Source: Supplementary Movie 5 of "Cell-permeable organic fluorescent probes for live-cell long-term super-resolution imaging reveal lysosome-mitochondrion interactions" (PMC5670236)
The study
The authors make cell-permeable fluorescent dyes for lysosomes, test an existing dye (Atto 647N) as a mitochondrial marker, and use them together to film both organelles in living human osteosarcoma (U2OS) cells by structured illumination microscopy (SIM), a super-resolution method (about 90 nm).

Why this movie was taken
It is one of several two-colour time-lapses of lysosomes and mitochondria in live cells, with no serum starvation described. Green is Lysosome-565, a probe that binds cysteine cathepsins in lysosomes; magenta is Atto 647N, marking mitochondria. The imaging medium contained Trolox, an antifading agent. Single panel, a small cropped region of a cell. Each single-colour SIM image took 270 ms; two-colour frames are 6 s apart, 137 frames, clock (min:s) from 00:00 to 13:36. Scale bar 1 µm. Fast movement during an exposure can create false patterns inside lysosomes in SIM images.

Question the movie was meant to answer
How do lysosomes and mitochondria move, change shape and sit relative to each other over several minutes?

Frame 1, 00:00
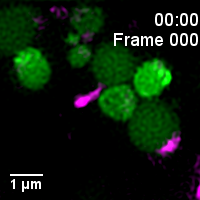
Lysosomes in this patch of a U2OS cell sit in a loose cluster, with short mitochondria against some of them. Lysosomes digest cargo with cathepsins in an acidic lumen, and exchange membrane and contents by full fusion or brief kiss-and-run contacts. Mitochondria make ATP and are reshaped by fission and fusion. In other work, both travel on microtubules and meet at tethered contacts, regulated by Rab7, that can mark fission sites, while damaged mitochondria reach lysosomes by mitophagy. The movie asks how long such contacts last and whether they change either partner.

The lysosomes are rounded and range from about 0.4 to over 1.5 µm, large for this organelle. Lysosome-565 is weak and even in the largest and stronger in several smaller ones, so cathepsin is probably more dilute in swollen compartments, though focus could contribute. Two lysosomes carry a bright cap at one edge, perhaps concentrated enzyme or a small lysosome docked there; motion during exposure could also pattern their interiors.

A mitochondrion about 1 µm long points its thin end into the cleft between two lysosomes, and another hugs the rim of a large, dim one. This shows closeness, not tethering. Faint Atto 647N inside some lysosomes could be mitochondrial material or signal crossover, so it does not establish mitophagy.

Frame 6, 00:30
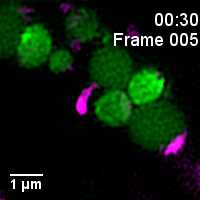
Small lysosomes are making fast, brief visits while the larger ones mostly jostle in place, until the capped lysosome jumps about 0.7 µm between 00:24 and 00:30. The smallest lysosome leaves its neighbours, and one of similar size is beside the mitochondrion 6 s later, about 1.4 µm away. If it is the same organelle, that is at least 0.2 µm/s, which suggests microtubule motors. It stays about 18 s and is gone by 00:30; a faint one then lies near the upper lysosomes, but its identity is uncertain. The mitochondrion neither divides nor takes up visible lysosomal label. Its blunt end swings away while its thin tip stays near the upper dim lysosome, so it may be anchored there.

A mid-sized lysosome crosses to the capped one by 00:24, and they still touch, distinct, after the jump, so there is no full fusion. The other cap slides around its host's rim and fades, favouring a mobile docked lysosome over fixed enzyme, though mixing or focus could contribute. The rim-hugging mitochondrion remains with its large lysosome throughout, making that association more durable.

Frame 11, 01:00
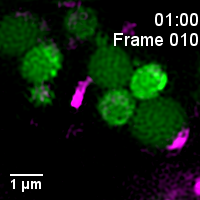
The mid-sized lysosome and its capped neighbour now travel largely as a pair: they shift toward the cell region above, hold there from 00:42 to 00:48, then move back 1.0–1.2 µm in 12 s, about 0.1 µm/s, still distinct. Shared reversals suggest a physical link or a common microtubule track. A faint Atto 647N speck stays with the smaller lysosome but changes sides repeatedly, so it may be a mitochondrial fragment riding on a rolling lysosome; its overlap at 01:00 does not show engulfment. A tiny lysosome beside the dim cluster breaks into stripes at 00:36, a sign of rapid transport during exposure.

The mitochondrion's tip stays beside the upper dim lysosome while its body swings, strengthening the case for an anchor, and it does not divide. The rim-hugging mitochondrion slides along its large lysosome and back, so that association is lasting yet mobile.

The cap that had faded returns as a crescent at its host's outer edge, arguing against mixing and for rotation or focus.

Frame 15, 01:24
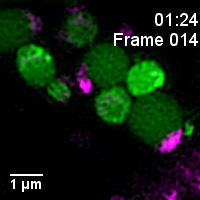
The mitochondrion with the thin tip swings in against the upper dim lysosome and becomes more compact, mainly between 01:06 and 01:12. Its blunt end moves about 0.5 µm, and its tip slides along the lysosome's edge, so any anchor there must be mobile. Its bright body shortens, breaks into a mottled pattern at 01:18, then partly re-forms. That recovery favours tilting, focus or motion over fission, and lasting depolarisation is unlikely; I see no separate daughters.

The mid-sized lysosome, striped by fast motion at 01:06, swings around its capped partner toward this mitochondrion but stays distinct from both. Its Atto 647N speck changes sides again, supporting surface riding. In the capped partner, the enzyme-rich region shifts from the mitochondrion-facing side to the upper edge, probably by rotation.

A small lysosome, striped at 01:18, is compact by 01:24 beside the rim-hugging mitochondrion. It has probably paused there, but contact is unproven.

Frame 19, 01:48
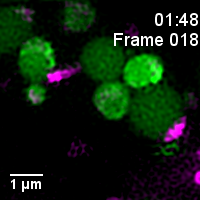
The mitochondrion with the thin tip pivots and now bridges the gap between two lysosomes. From 01:24 to 01:36 it regains its elongated form, confirming that its earlier shortening was not fission, then its tip curves toward the upper dim lysosome by 01:42. In the next 6 s its blunt end swings about 1 µm to the capped lysosome while its tip stays near the dim one. A pull at the blunt end against a mobile anchor at the tip would explain this, though neither is proven. The capped lysosome's cathepsin-rich crescent now extends toward the arriving mitochondrion, but rotation could do that without any contact response.

The mid-sized lysosome moves back beneath its capped partner, still distinct. Its Atto 647N speck often falls within its outline, so tumbling internal cargo is as plausible as the surface riding I favoured.

The small lysosome's pause was brief: by 01:36 it is patterned by motion again, and by 01:48 a similar one is beneath the rim-hugging mitochondrion, which still slides along its large lysosome.

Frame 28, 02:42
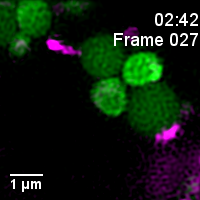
The mitochondrion with the thin tip keeps its hold near the upper dim lysosome, while its contact with the capped lysosome proves temporary. Its blunt end stays against the capped lysosome through 02:06, is patterned by motion at 02:12, and swings beneath it by 02:24. The capped and mid-sized lysosomes then travel away together, the capped one covering about 1.3 µm in 12 s, probably by motor transport. The blunt end swings the same way but across a visible gap, so a shared track or local flow explains this better than a rigid tether. The mitochondrion stays whole.

The capped lysosome's crescent resolves into a bright dot at 02:12 and 02:24, then disappears, consistent with a small docked lysosome or rotation. The Atto 647N speck lies outside the mid-sized lysosome at 02:12, weakening my internal-cargo reading, although motion between exposures could offset it.

The four-lysosome cluster and its rim-hugging mitochondrion barely shift; the small visitor beneath is gone by 02:36.

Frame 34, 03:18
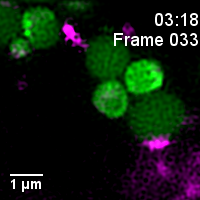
The mitochondrion with the thin tip touches the capped lysosome again, but only briefly. As that lysosome drifts back about 0.3 µm, the blunt end swings up to its edge at 02:54, dims and breaks into a motion-like pattern at 03:00, and is whole and bright again by 03:12 across a narrow gap. Its tip stays close to the upper dim lysosome throughout, further supporting a mobile anchor there and recurrent, short-lived contact at the other end.

The rim-hugging mitochondrion slides about 0.5 µm around its large lysosome, mostly after 03:00, turning so that it still lies along the rim. That fits an association that can slip, perhaps several weak tethers, better than one fixed point. The four lysosomes around it shift slightly together and stay distinct.

In the capped lysosome, bright label reappears at the edge away from the mitochondrion and resolves into separate dots by 03:06. This favours small docked lysosomes or enzyme-rich patches over one continuous cap, though SIM patterning could exaggerate the dots.

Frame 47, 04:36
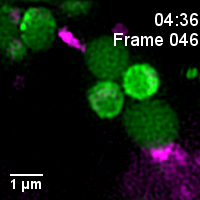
The organelles settle into a quieter phase, in which associations persist through small shared movements. The large lysosome and its rim-hugging mitochondrion shift about 0.3 µm, mostly after 03:42, staying closely apposed. The brightest lysosome moves about 0.2 µm in the same direction as that lysosome, so local cytoplasmic flow carrying much of the cluster explains the shared shift as well as a slipping tether does. Fainter Atto 647N strands appear beside this mitochondrion and vanish again, probably neighbours moving through focus, so they do not establish mitochondrial fusion.

The thin-tipped mitochondrion stays whole, with its tip at the upper dim lysosome. Its blunt end closes on the capped lysosome around 04:12, but a narrow gap is visible again by 04:36.

A small lysosome sits beside the brightest cluster member at 03:42, then retreats about 0.8 µm by 04:36. The host shows no clear gain of label, so this may be a passing encounter; kiss-and-run exchange remains unproven.

The capped lysosome's bright dots remain along its outer edge, suggesting less rotation than before.

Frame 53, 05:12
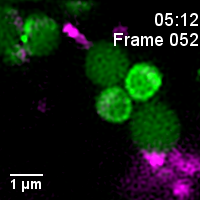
The four clustered lysosomes shuffle slightly without merging. The mid-bright one shifts about 0.2 µm, ending about 0.1 µm nearer the large, dim host of the rim-hugging mitochondrion, while the brightest ends about 0.1 µm further from that host, and all four keep their own outlines and label levels. Gentle jostling, or loose tethering, fits better than fusion or a general tightening of the cluster. The small visitor continues out of view by 05:12, and the brightest lysosome shows no clear gain of label, supporting a passing encounter.

The rim-hugging mitochondrion dims and spreads around 04:48–04:54, then is compact again by 05:06, having slid roughly 0.3 µm along its host. Its recovery favours tilting or focus over damage, and the slide again fits a slipping contact. A neighbouring Atto 647N strand briefly seems joined to it, then looks separate; overlap is as likely as fusion followed by fission.

The thin-tipped mitochondrion keeps its tip at the upper dim lysosome and a gap at its blunt end. On the capped lysosome, one dot slides along the edge and stands apart from the crescent, strengthening the case for a small docked lysosome.

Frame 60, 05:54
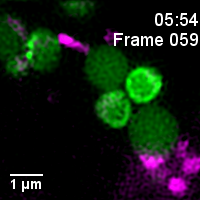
The thin-tipped mitochondrion bridges the capped and upper dim lysosomes again. The capped lysosome stays nearly in place until 05:42, then moves about 0.3 µm in 6 s with its mid-sized partner; the mitochondrion's blunt end swings more slowly after it, and the already narrow gap closes by 05:54. Its tip stays at the dim lysosome. This repeats the earlier pattern of durable tip association and recurrent blunt-end contact, but the lysosome's step could simply bring the partners together, so no capture is shown.

The rim-hugging mitochondrion slides about 0.3 µm one way by 05:36 and back by 05:54 while its lysosome barely moves, so the contact slips independently of lysosome transport. The mid-bright lysosome becomes less round, tapering away from the upper dim one; membrane deformation by its neighbours is plausible, though motion could distort it. Nothing fuses.

On the capped lysosome, the separate dot nears the crescent at 05:36 and moves away again without merging, as a docked vesicle or rotation could explain. The Atto 647N speck travels with the mid-sized lysosome.

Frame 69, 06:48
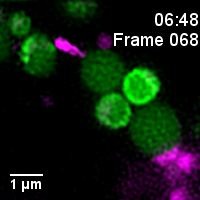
The mid-sized lysosome changes sides on its capped partner while that partner hardly moves, so the pair's link is loose. It lies beneath the capped lysosome until 05:54; at 06:00 only an Atto 647N speck is clear at that site, and by 06:06 a lysosome of similar size, with pale overlapping Atto 647N signal, sits on the opposite side, about 1.2 µm away, and stays there to 06:48. If it is the same organelle, it made a run of at least 0.1 µm/s, probably motor-driven. The speck left behind at 06:00 means that it need not have carried its speck, and arrival of a different lysosome cannot be excluded.

The thin-tipped mitochondrion and the lysosomes at both its ends drift about 0.15–0.2 µm the same way, keeping the bridge closely apposed for nearly a minute. This is longer than earlier blunt-end contacts, though local flow could carry all three.

The mid-bright lysosome is round again by 06:12, so its taper was transient, more likely motion than lasting deformation. The rim-hugging mitochondrion slides back and forth, then by 06:48 blends with an approaching neighbour; overlap or focus is as likely as fusion. The four clustered lysosomes stay distinct.

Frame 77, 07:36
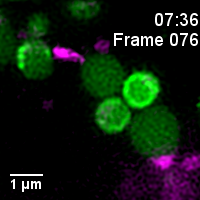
The mid-sized lysosome creeps around its capped partner, covering about 0.5 µm in 48 s. That is far slower than the fast run inferred earlier, and fits a loose, sliding link or slow drift better than continuous motor transport. The cap stays on the partner's outer edge, so the smaller lysosome slides over its host rather than the pair rotating together. By 07:36 an Atto 647N speck lies outside the mid-sized lysosome while pale signal still overlaps it, so the two signals may not be one cargo.

The thin-tipped mitochondrion keeps its bridge, closely apposed at both ends. Between 07:18 and 07:30 its blunt end swings about 0.2 µm along the capped lysosome, so that contact also seems able to slip. Part of the displacement is a roughly 0.1 µm shift shared by the whole field, which also weakens the earlier shared drift as evidence of tethering.

The rim-hugging mitochondrion and its neighbour separate again within seconds, favouring overlap over fusion. It then becomes more compact, perhaps by tilting, while still against its lysosome. The four clustered lysosomes remain distinct.

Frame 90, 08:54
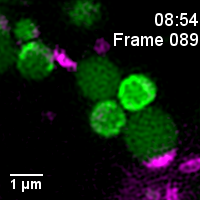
The thin-tipped mitochondrion keeps its bridge as its two lysosomes move closer. The upper dim lysosome and the bright and mid-bright cluster members shift about 0.15 µm toward the capped one, narrowing the gap, and the mitochondrion turns diagonally and looks slightly stubbier. It is more likely tilted than divided; no daughters appear. Both ends stay close to their partners, consistent with tethering or simple confinement.

On the capped lysosome, a bright dot protrudes from the outer edge from 07:48 to 08:42 and is gone by 08:54, without obvious brightening of the crescent. A docked vesicle leaving or moving out of focus is likelier than visible fusion. The patch beside the mitochondrion brightens before the dot vanishes, so it is separate.

The mid-sized lysosome reverses its creep, sliding about 0.35 µm back along its capped partner, which fits a loose link or undirected drift better than steady motor transport. Around 08:30, Atto 647N specks flank it on both sides, so my earlier side-switching speck may have been several objects.

The rim-hugging mitochondrion lengthens again along its host, supporting tilt over damage.

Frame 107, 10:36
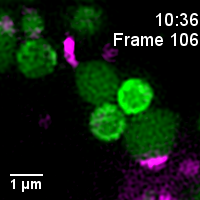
The thin-tipped mitochondrion lets go of the capped lysosome after about four minutes of close apposition. It stays mottled and bridging through 09:30, regains a smooth, brighter rod by 09:48, which supports tilt or focus over damage, then bends as a narrow gap opens by 10:18. By 10:36 its blunt end has swung another 0.3 µm away, while its tip remains at the upper dim lysosome. The two lysosomes are still about 2 µm apart, centre to centre, so the mitochondrion was not simply stretched off; a pull on it or a lost weak tether is more plausible. It separates whole, without fission.

A bright dot is back on the capped lysosome by 09:12, weakening my suggestion that it had left. By 10:00 the label lies in scattered dots, and by 10:36 it is more even. Dispersal of enzyme patches, or fusion of docked vesicles, is now plausible, but rotation could look similar.

The rim-hugging mitochondrion shortens, then lengthens again, sliding about 0.4 µm along its host after 09:12 and partly back by 10:36. That large host also grows an angular shoulder beside the brightest lysosome from about 10:18; its soft membrane may be deformed, or a dim neighbour may overlap it.

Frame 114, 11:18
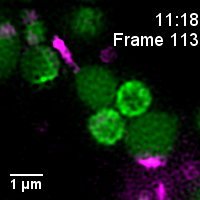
The brightest lysosome abruptly loses much of its Lysosome-565 signal and becomes a ring. Between 11:00 and 11:06 its centre dims by nearly 40% and the whole organelle by about a quarter, probably more because the display was saturated, and it stays dim to 11:18. Its diameter holds near 1.1 µm and its close neighbours do not dim, which argues against bleaching or a focus change across the field. A sudden leak or brief membrane opening, perhaps provoked by the imaging light, would fit, with bound enzyme left at the rim; a tilt of this one organelle remains possible.

The thin-tipped mitochondrion swings back to the capped lysosome, so its earlier release was not lasting. Its blunt end moves about 0.2 µm between 10:36 and 10:42, then creeps closer until only a narrow gap remains. From 10:54 it lengthens from about 0.9 to 1.2 µm and its tip begins to thin, without division. The upper dim lysosome drifts about 0.15 µm away and the tip follows, fitting a durable association, though other cluster members drift similarly.

The capped lysosome's label lies along its rim at 10:42, is nearly even by 11:00, then gathers on the mitochondrion-facing edge at 11:12 and the lower edge by 11:18. This return argues against the lasting dispersal or vesicle fusion I considered at 10:36; rotation or a mobile patch is more likely.

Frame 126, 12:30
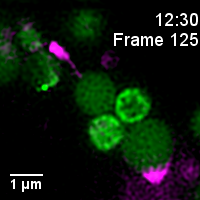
The thin-tipped mitochondrion stretches between its two partners and its main mass shifts toward the capped one, leaving a slender tail behind. It lengthens from roughly 1.2 to 1.4 µm; its blunt end closes on the capped and mid-sized lysosomes by 11:54 and stays near them. Its thick body, which used to reach almost to the upper dim lysosome, now ends about 0.5 µm short of it, linked only by the faint tail. A pull on the body against a held tip would explain this partial handover, though tilting could change the apparent length; it does not divide. Most organelles shift about 0.15–0.25 µm the same way, so common motion says little about tethering.

The large lysosome moves about 0.3 µm and its rim mitochondrion goes with it, changing from a flat plate to a wedge by 12:18, its broad side still on the lysosome.

The brightest lysosome does not recover, so its loss was no flicker, while the mid-bright one touching it brightens by about 10%. Transfer between them is conceivable, but the gain is slow and small. The capped lysosome also loses about a third of its typical interior signal by 11:54 while the upper dim one holds steady; leakage, tilt or motion could explain this. Its bright dot, resolved by 11:42, lengthens inward at 12:06 and rounds up again, favouring a docked vesicle over a spreading patch.

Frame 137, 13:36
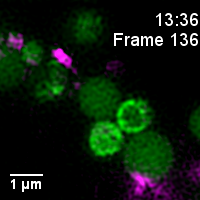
The thin-tipped mitochondrion's tail breaks up beside the upper dim lysosome, making this the movie's best candidate for fission at a lysosome contact. The tail is continuous at 12:54–13:00; from 13:06 to 13:18 the Atto 647N signal in a gap about 0.3 µm from the lysosome falls almost to background, leaving a speck at the lysosome and a stub on the body. The gap is partly bridged at 13:24 and open again at 13:36, so a tail too thin or out of focus could explain it, and the recording ends before a daughter separates convincingly. The body stays beside the capped lysosome, about 0.6 µm from the dim one. Elsewhere, lysosomes marked 43 of 73 divisions, yet only 3 of 100 ER-lysosome-mitochondrion contacts ended in fission (PMC8429648), so contact alone predicts little.

The rim-hugging mitochondrion slides about 0.5 µm along its large lysosome, mainly after 13:00, while the lysosome moves about 0.3 µm with its cluster. It then turns so that mainly one end touches the rim, and dims, fitting a slipping contact that may be loosening.

The capped lysosome's dot vanishes by 12:54 and returns by 13:18, again favouring rotation or focus. The brightest lysosome's ring persists and keeps fading slowly, which fits a lasting loss of label, not a move of enzyme to its rim. The clustered lysosomes never visibly fuse.

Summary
Lysosomes digest cargo with cathepsins, while mitochondria make ATP; in other work, tethers linking them can mark fission sites. Here, four clustered lysosomes drifted roughly 1 µm overall but kept their arrangement and separate outlines from 00:00 to 13:36. Small lysosomes made fast visits, especially before 02:00, probably driven by motors. The capped lysosome and its mid-sized partner often moved together, but the partner apparently changed sides by 06:06, then crept one way and back, so their link was loose. Between 11:00 and 11:06 the brightest lysosome abruptly lost nearly 40% of its central label and never recovered.

One mitochondrion kept its thin tip near the upper dim lysosome while its blunt end repeatedly approached and left the capped one. It bridged the two from 01:48 to about 02:06, again from 05:54 for about four minutes, separated by 10:18, then returned. From 11:18 its body shifted toward the capped lysosome, drawing out a tail that looked broken from 13:06, but division remained unproven. The second mitochondrion slid around its large lysosome and looked only partly apposed by 13:36. No lysosome fusion was convincingly visible.

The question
The movie answers this partly. It clearly shows movement and relative position: associations ranged from visits of seconds (00:30) to apposition lasting nearly the whole recording, at the rim-hugging mitochondrion (00:00, 05:12, 08:54, 13:36). The thin-tipped mitochondrion combines a durable tip association with recurrent blunt-end contact (01:48, 05:54, 08:54), then a partial handover of its body from one lysosome toward the other (12:30). Earlier mitochondrial shortening reversed and could be tilt or focus; the late thinning and break have no follow-up. Contact mechanism and mitophagy are not resolved: proximity at about 90 nm does not prove tethering, and Atto 647N overlapping lysosomes does not prove engulfment. This is also one small region of one cell.

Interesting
1. The brightest lysosome changed in two phases. Its rim slowly became brighter relative to a steady centre by about 05:00; then, in one 6 s interval at 11:06, its centre fell by nearly 40% and its rim also dimmed, while its close neighbours did not and its diameter held. I am confident of the step, less so of its cause: membrane leakage, perhaps light-induced, brief opening to another compartment, or a tilt. Three-dimensional imaging with a membrane marker, a galectin-3 damage reporter and varied light dose would separate these.

2. Neighbouring lysosomes kept very different label levels for 11 minutes despite close apposition, suggesting little content exchange; after 11:06 the mid-bright one gained about 10% and became brighter than its former superior. Transfer is a low-confidence idea, since the gain was slow and small. In HeLa cells, lysosomes tethered for about a minute on average, in two-minute recordings, and separated more often than they fused (PMC9437119). A photoactivated luminal dextran would test exchange.

3. The thin-tipped mitochondrion may hold at one end and divide there. Persistent proximity is clear; tethering is moderately likely and fission uncertain. Longer three-dimensional imaging with Drp1, ER and Rab7 markers, plus disrupted Rab7 GTP hydrolysis, would test both.

